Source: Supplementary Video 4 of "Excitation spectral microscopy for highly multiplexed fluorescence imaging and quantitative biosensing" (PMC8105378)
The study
The authors build a wide-field fluorescence microscope that keeps one fixed emission band and rapidly switches the excitation wavelength in step with the camera. Each pixel's excitation spectrum is then unmixed into separate fluorophores, to image several structures or biosensors in living cells.

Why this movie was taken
It is an example of the fastest mode, with four excitation wavelengths and a camera at 202 frames per second, giving one unmixed image about every 20 ms. It shows a small area of a live cell (probably COS-7; not stated for this recording), with no drug treatment mentioned. Two panels show the same field: left, endoplasmic reticulum (ER, yellow) with lipid droplets (magenta); right, ER alone. The labels are probably tdTomato-ER3 for ER and LipidSpot 488 for droplets, as in the companion experiment; the colour assignment is inferred from the figure text. The printed clock runs from -0.01 to 9.25 s. Scale bar 1 µm.

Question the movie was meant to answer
How do lipid droplets and the nearby ER move and change shape relative to each other on a timescale of tens of milliseconds to seconds?

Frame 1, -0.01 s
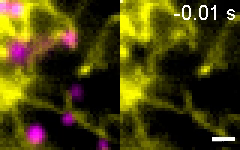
The ER is a single continuous membrane network that makes neutral lipids. Lipid droplets, oil cores wrapped in one phospholipid monolayer, bud from it and often stay attached, exchanging lipid and protein (PMC8060488). In other mammalian cells, motors and growing microtubule tips pull out ER tubules, and motors also carry droplets. A droplet can therefore ride with a tubule, pull on it, or pass it untethered, and the fast ER and droplet-dye imaging here should help separate these cases by whether the two move together.

At the start, the ER is dense on one side of the field, probably stacked or sheet-like and nearer the cell body, and thins into sparse tubules with wide gaps. Droplets sit mostly along this network. One fills a hole in the ER signal within the dense region, as expected for an oil core that excludes the ER marker. A dimmer droplet lies beside the upper end of a short side branch rising from a long tubule, and another sits against that tubule near the branch's base. The brightest isolated droplet lies in a gap beside a tubule. A compact bright ER spot ends another strand, possibly a folded tip. Contact is plausible, but one blurred frame shows only proximity, not tethering or motion.

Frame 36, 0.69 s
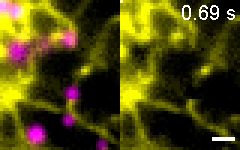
The ER beside the upper droplet rearranges on two sides, so membrane and droplet change position relative to each other within half a second. The outer third of the short ER branch, about 0.3 µm, disappears between 0.21 and 0.23 s, and the remaining stump brightens and leans toward the droplet. A fainter strand shows the old reach again at 0.37–0.41 s and is gone by 0.49 s. Such a sudden loss with a brief return suggests a thin tubule tilting or bending out of focus more than steady retraction, although a fast recoil of membrane under tension is possible.

The droplet then drifts about 0.13 µm toward the branch between roughly 0.3 and 0.5 s and sits over the stump. Its dye signal nearly doubles by 0.6 s, probably as it moves into focus, so some of its motion is along the optical axis.

From about 0.5 s a thin ER strand also appears between the compact ER spot and the droplet's far upper side. This may be a tubule extending toward the droplet or one swinging into view. The compact spot itself, the droplet in the ER hole and the isolated droplet barely move, so these changes are local and not whole-cell drift.

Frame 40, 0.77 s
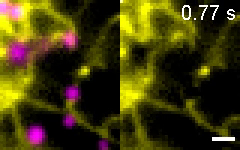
The ER stump keeps its length and the droplet stays over it through these 80 ms, so the arrangement reached after the branch's sudden loss is stable for now. The stump is probably in a local balance of tension, or held by the long tubule it joins. The droplet's stillness fits a tether but does not prove one: in crowded cytoplasm, a free droplet this size would probably diffuse less than 0.1 µm in this time. The thin ER strand between the compact spot and the droplet's upper side also persists.

Near the far end of the long tubule, a curved ER strand seems to join it at 0.71 s, looks weaker at 0.73–0.75 s, and is clear again at 0.77 s. This is more likely a thin tubule bending in and out of focus than repeated fusion and breakage of membrane. The other droplets and the compact ER spot hold position to within about 0.1 µm.

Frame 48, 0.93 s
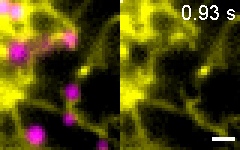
The ER begins to close around the droplet over the stump, while the droplet itself stays within 0.1 µm of its place for another 160 ms. Faint membrane appears on both sides of it. One strand flickers along the flank facing the dense ER, clearest at 0.83, 0.91 and 0.93 s. On the far side, the strand from the compact ER spot runs down past the droplet, and at 0.93 s it seems to meet the stump, whose tip looks forked. The fork may therefore be two thin strands meeting the stump on either side of the droplet, though each is near the noise in a single frame.

The oil core still shows as a complete ER void, so membrane lies beside the droplet and not yet across it. A tether or a crowded pocket could hold it, and slow diffusion still cannot be ruled out. The curved strand at the long tubule's far end fades again, in keeping with movement in and out of focus. The droplet in the ER hole still excludes the marker.

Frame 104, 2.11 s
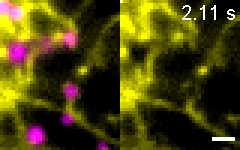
The ER gathers around the droplet over the stump during this 1.2 s, the clearest change in the field. Signal on the flank facing the dense ER roughly doubles, signal over the top and far side rises from near nothing to a weaker rim, and the dark ER void at the droplet partly fills. The droplet's dye signal is steady meanwhile, and the same droplet at equal brightness had almost no ER signal over it at 0.5–0.9 s. Dye leaking into the ER channel or refocusing of the droplet is therefore an unlikely cause. Thin tubules probably moved against the droplet, or a membrane fold spread along it. In any one frame the rim is broken, and the forked stump tip of 0.93 s is not resolved as a lasting fork.

The droplet moves about 0.1 µm or less. A freely diffusing droplet would probably have wandered a few tenths of a micrometre, so confinement now looks likelier than slow drift, and the gathering membrane could contribute. It is not required, though: the bright droplet in the gap, beside a tubule but without an ER rim, stays just as still. Cytoskeletal crowding, or contacts too faint to see, could hold both.

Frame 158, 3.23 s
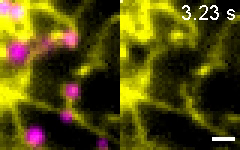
The ER continues to build up along the droplet above the stump, making membrane contact the stronger explanation for its confinement. Signal on the flank facing the dense ER grows by about half during this interval. A patch there persists from about 2.3 s, separated from the stump by a gap, and by 2.85 s the two form one curved strand reaching roughly 0.7 µm past the stump's end. Because the far patch shows before the middle, this is probably a thin tubule bending into focus, settling onto the droplet or filling with ER marker, rather than simple growth from the tip.

A weaker rim lies over the droplet's top and, more faintly, its far side, so the membrane forms an uneven, partial cup, thickest toward the dense ER. Freeze-fracture work in other cells describes an ER cup holding droplets (PMC8060488), but blur here prevents telling a cup from a tubule curving round. The droplet shifts less than 0.1 µm.

The isolated droplet remains almost still, and the compact ER spot keeps its position and average shape.

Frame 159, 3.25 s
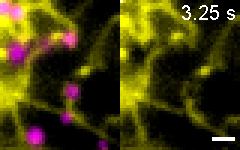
The ER and its droplets do not visibly rearrange in this single 20 ms step. The ER marker signal drops at once across the dense ER, the sparse tubules and the compact spot, while their outlines stay put. Membrane or marker could not leave the whole network together that fast, so this is almost certainly a change in illumination, unmixing or display scaling rather than biology.

That matters for the ER strand beside the formerly capping droplet. It now looks fainter and less continuous above the stump, but it dims along with the rest of the ER, so this is not evidence that the membrane has let go. Faint signal remains on the droplet's flank, and the droplet keeps its place, so the contact reading stands. The droplet in the ER hole still excludes the marker, and the isolated droplet is still, as expected over so short a time whether or not droplets are tethered.

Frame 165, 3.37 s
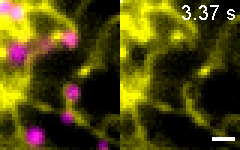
The ER keeps its hold along the flank of the droplet above the stump. At 3.29 s, as the network's signal returns to its usual level, the curved strand can be followed from the stump onto the droplet's side, and at 3.37 s it is a clear, continuous arc. Outlines barely move throughout, which supports the view that the dimming was not biological and the membrane never let go. The droplet shifts less than 0.1 µm. Contact that is strongest on one side, with a weaker rim over the top, remains the best reading, though a tether is still unproven.

The long tubule looks interrupted at 3.37 s, just short of the stump on its dense-ER side. Its signal at this thin stretch falls as low in about a quarter of all frames, so a faint tubule near the detection limit or bending slightly out of focus is likelier than a break. The ER void around the embedded droplet looks more fully enclosed, but only in this last frame, so I would not call it remodelling.

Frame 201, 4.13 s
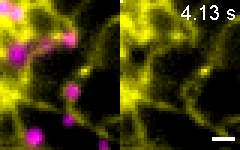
The ER thickens over the top of the droplet above the stump, while its stronger contact on the flank facing the dense ER persists through another 0.76 s. Averaged over the interval, signal over the top rises by roughly a third, and a fainter rim continues round the far side, with the oil core as a void inside. Single frames such as 3.49 and 4.13 s show this rim more or less completely. An uneven cup of membrane, or a tubule curving over the droplet, therefore fits better than contact on one flank alone. The droplet moves less than 0.1 µm.

The long tubule is traceable again up to the stump by 3.41 s, so its gap at 3.37 s was not a break. The droplet near the stump's base slips a little under 0.1 µm away from its neighbour, mostly after 3.75 s, while the tubule barely shifts. A loose tether would allow this, as would slow diffusion.

In the dense ER, the curved strand now reaches further around the outermost droplet, probably by bending into focus.

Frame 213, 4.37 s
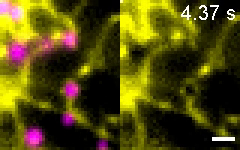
The ER goes on partly enclosing the droplet above the stump, with no real change in how much membrane surrounds it. The rim is strong on the flank facing the dense ER and over the top, and weaker on the far side, at the same average level as in the preceding half second. It looks more complete at 4.29 and 4.37 s, and at 4.37 s it surrounds a small, sharp ER void with the stump leading up to it. That frame is brighter for both ER and droplet dye across the field, and the embedded droplet's void darkens too, so the sharper ring is mostly an imaging fluctuation and not new wrapping.

A steady, lopsided cup, or a tubule curved over the droplet, would give this picture. The droplet, its neighbour near the stump's base and the isolated droplet shift by no more than about 0.05 µm on average, too little to show tethering.

Elsewhere the network only fluctuates: the dense ER's edge below its embedded droplet broadens and narrows without a new connection.

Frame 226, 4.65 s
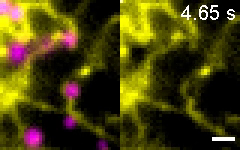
The ER keeps the same partial enclosure of the droplet above the stump, although single frames vary between a ring at 4.41 s, patches, and a plain flank arc at 4.65 s. Averaged over this interval, signal on the flank, over the top and on the far side is unchanged from just before, so the weaker rims reflect signal near the noise and not membrane letting go. The contact remains lopsided, strongest toward the dense ER, and the droplet itself moves less than 0.1 µm.

The droplet near the stump's base is more mobile. It holds its place until about 4.5 s, then moves about 0.15 µm away from the stump by 4.65 s, while the adjacent tubule holds its course. Its motion is thus partly uncoupled from the ER, consistent with a flexible tether or no tether, driven by thermal or local cytoplasmic jostling. The isolated droplet barely moves, so this is not field-wide drift.

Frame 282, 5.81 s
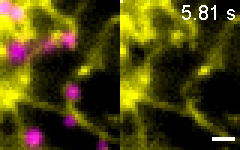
The ER's enclosure of the droplet above the stump loosens slightly, while both it and its droplets otherwise hold their arrangement for another 1.2 s. Averaged over the interval, the rim over the top and far side weakens by about a quarter to a third, and the flank facing the dense ER keeps most of its signal. Some membrane may have slid off the droplet's top or tilted out of focus. The frame-to-frame switching between broken ring, partial rim and faint arc is mostly noise and does not show repeated wrapping and release. The droplet shifts less than 0.1 µm.

The droplet near the stump's base moves back toward the long tubule by about 0.1 µm by 5.03 s, then wavers over a similar distance. Because it reverses its earlier slip instead of wandering off, it is probably confined by a flexible tether or a crowded pocket.

The compact ER spot stays slightly more elongated on average than in the first seconds, perhaps a tubule tip tilting or unfolding. A small ER spot brightens in the dense network by 5.81 s, but it is too recent to call remodelling.

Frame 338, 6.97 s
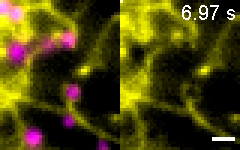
The ER and its droplets stay confined to the same arrangement for another 1.2 s, and the most informative part is what persists. ER signal lies on the same flank of the droplet above the stump throughout. It is a faint arc at 6.21 s, a clearer curve leading up from the stump at 6.59 and 6.79 s, and a patchy hook around a small void at 6.97 s. A tubule held against one side still fits better than a complete cup, and the droplet shifts less than a pixel.

The droplet near the stump's base only jitters by about a pixel, nearest the tubule around 6.21 s. Its failure to wander off adds modest support for confinement, by a tether or by crowding.

The small ER spot that brightened at 5.81 s fluctuates and has dispersed by 6.97 s, so it was probably transient membrane crowding or focus. An ER strand beside the embedded droplet looks sharper in the last frame, as does that droplet's void, which suggests better focus rather than remodelling.

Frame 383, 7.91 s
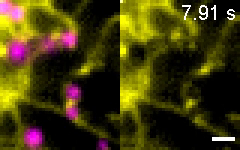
The droplet near the stump's base leaves its pocket and moves onto the ER junction, and the ER reorganises in the same moment. It only jitters until 7.67 s, then covers about 0.3 µm by 7.79 s and creeps slightly further by 7.91 s, ending roughly 0.4 µm nearer the upper droplet, which stays almost put. The confinement seen earlier was therefore temporary.

At 7.69 s, as the droplet starts to move, the continuous bend from stump to long tubule first separates into a bright spot between the droplets and a gap, with the tubule resuming beyond. The bend looks joined again at 7.71 s, and from 7.73 s the spot and gap persist, the gap lying where the droplet now sits. Membrane is probably bunching into the spot, which brightens by about a quarter. The droplet may be pushing ER aside, or the contracting ER may be drawing the droplet in; the two begin too close together to say which leads. Its oil core could also hide an intact tubule, so I would not call this severing.

A motor pull, release of a tether or shortening of attached ER could produce this step, which averages over 2 µm/s, but a thermal jump remains possible. Closer spacing does not show droplet fusion. ER signal persists on the upper droplet's flank.

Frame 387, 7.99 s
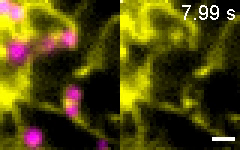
The two droplets draw together, closing by a further 0.15–0.2 µm to centres roughly 0.7 µm apart. Both move: the lower one advances about 0.09 µm along the stump's line and the upper one, still for seconds before, comes about 0.07 µm down to meet it. Their opposite directions rule out shared drift. Mutual approach fits shortening of ER attached to both, attraction through a shared membrane, or coincident thermal motion, which this short interval cannot separate. The lower droplet's dye signal also rises somewhat, so it may be moving into the upper droplet's plane. The two stay distinct.

The bright ER spot stays between them throughout and moves slightly toward the dense-ER side. This is probably the stump's membrane, bunched or displaced sideways as the droplets close on it. It remains continuous with the ER along the upper droplet's flank. At 7.93 s the long tubule reaches the spot from the dense ER, which argues against severing on that side; beyond the lower droplet a gap remains, where the droplet could still be hiding membrane.

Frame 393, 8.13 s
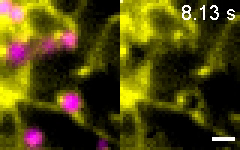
The two droplets at the ER junction very probably fuse. They keep closing on each other to about 0.6 µm and stay distinct through 8.09 s, then by 8.11 s there is one round droplet at their midpoint, which remains at 8.13 s. Its dye signal equals that of the two together, so neither droplet was lost, and it looks roughly a third wider, not far from the 26% expected when two equal volumes combine, given blur and a saturated display. Once monolayers join, interfacial tension should round small oil cores in far less than 20 ms, so a single-step change fits coalescence. Slow lipid transfer, known from CIDE proteins in fat-storing cells, would shrink one droplet gradually. One droplet stacking above the other remains possible, but both would have to jump about 0.3 µm at once.

The ER yields as the droplets merge. The bright spot between them lengthens along both droplets' sides, and at 8.11 s weaker ER signal still overlies the new droplet. By 8.13 s the bright spot lies about a quarter of a micrometre toward the dense ER, beside a new void with a faint, partial rim. The expanding middle probably pushed this membrane aside. The approach that began near 7.7 s thus now reads as the prelude to fusion.

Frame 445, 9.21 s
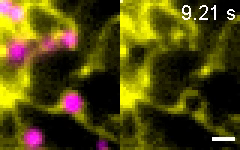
The ER settles around the merged droplet, and the droplet's persistence strengthens the case for fusion. It stays single and round for another 1.1 s, moving less than a pixel, whereas two droplets merely stacked would probably have drifted out of register.

The bright ER spot displaced at fusion spreads by 8.31 s into an arc around the droplet, and a partial ring then persists to 9.21 s. It is strongest on the side facing the dense ER and over the top, and weaker on the far side. The bunched membrane probably relaxed along the droplet's surface, held by contacts or simply draped around an obstacle. The isolated droplet, equally bright, shows no comparable ring, which argues against unmixing error alone.

The long tubule now reaches this arc from the dense ER and resumes beyond the droplet, so the gap at 7.91 s was probably displacement or masking. The embedded and isolated droplets barely move.

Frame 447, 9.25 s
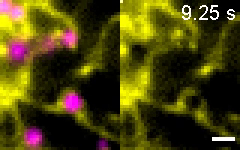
The ER and its droplets do not visibly rearrange in these last 40 ms. The merged droplet stays single and round and moves less than a pixel. ER still lies along its dense-ER side and over its top, while the far-side rim, fairly complete at 9.23 s, is patchy again at 9.25 s. That flicker is too fast and faint to show membrane letting go. The dense ER dims somewhat with its outlines in place, as at 3.25 s, so this is probably not biological.

The movie thus ends with the long tubule still meeting the droplet on both sides, so the ER has apparently accommodated the larger droplet without lasting breakage. Across the recording, droplets mostly sat confined for seconds while nearby tubules flexed, with one rapid approach and probable fusion. Persistent proximity supports ER contact, but neither a molecular tether nor the force behind that approach can be identified here.

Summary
The ER makes neutral lipids, and droplets store them as oil cores under one phospholipid monolayer, often staying in contact with the ER. Here the ER runs from a dense region into sparse tubules, with droplets beside or within it. Between 0.21 and 0.23 s a short ER branch abruptly lost about 0.3 µm of visible length, probably by tilting or bending, and the neighbouring droplet settled over the stump. From about 0.9 to 3 s ER gathered around this droplet as a lopsided rim, strongest toward the dense ER, which persisted until nearly 8 s. Other droplets stayed confined, shifting 0.1–0.2 µm while tubules flexed. From 7.67 s the droplet at the stump's base jumped toward it as ER between them bunched into a bright spot, and both then drew together. Between 8.09 and 8.11 s they became one larger, round droplet, very probably by coalescence. The displaced ER spread into an arc around it by 8.31 s. A partial rim, with the tubule meeting the droplet on both sides, lasted to 9.25 s.

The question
The movie largely answers this. Droplets stay near the same ER for seconds: the one at the stump's base wanders only about 0.1 µm however long it is followed between 0.8 and 7.6 s, as expected for confinement. It then moves about 0.3 µm in roughly 0.1 s (7.67–7.79 s), and fusion fits within one 20 ms frame (8.09–8.11 s). The ER changes shape more than droplets do: it collects around a droplet over about 2 s, loosens slightly after 4.65 s, condenses between the droplets from 7.69 s and rewraps the merged one at 8.13–9.25 s. The authors title the movie ER-mediated fusion of two droplets. ER contact before, during and after fusion agrees with that, but ER bunching and droplet motion begin together, so the movie does not show which drives which, and tethers cannot be resolved.

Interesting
Two droplets probably fused in at most 20 ms, with no treatment mentioned. Phosphatidylcholine-rich monolayers resist fusion (PMC12692553), and choline shortage can promote coalescence (PMC10866454), so local lipid composition, or light or dye stress, might have lowered the barrier. I am fairly confident of fusion, as dye signal was conserved, but not of its cause. Volumetric imaging would exclude stacking; varying light dose, dye and phosphatidylcholine synthesis would test causes.

Bright ER lay between the droplets just before fusion, and both droplets moved toward it. It could have drawn them together, held them apart, or simply been squeezed aside. Confidence in a pulling role is low to moderate. Super-resolution imaging of many encounters, with ER-shaping or tethering proteins such as seipin depleted, would help.

The isolated droplet moved less than 0.2 µm overall, beside a tubule but without an ER rim. Its confinement seems real, so wrapping by ER is not required; crowding or unseen contacts could suffice. Confidence is moderate. Tracking many droplets after microtubule or actin disruption would distinguish these.

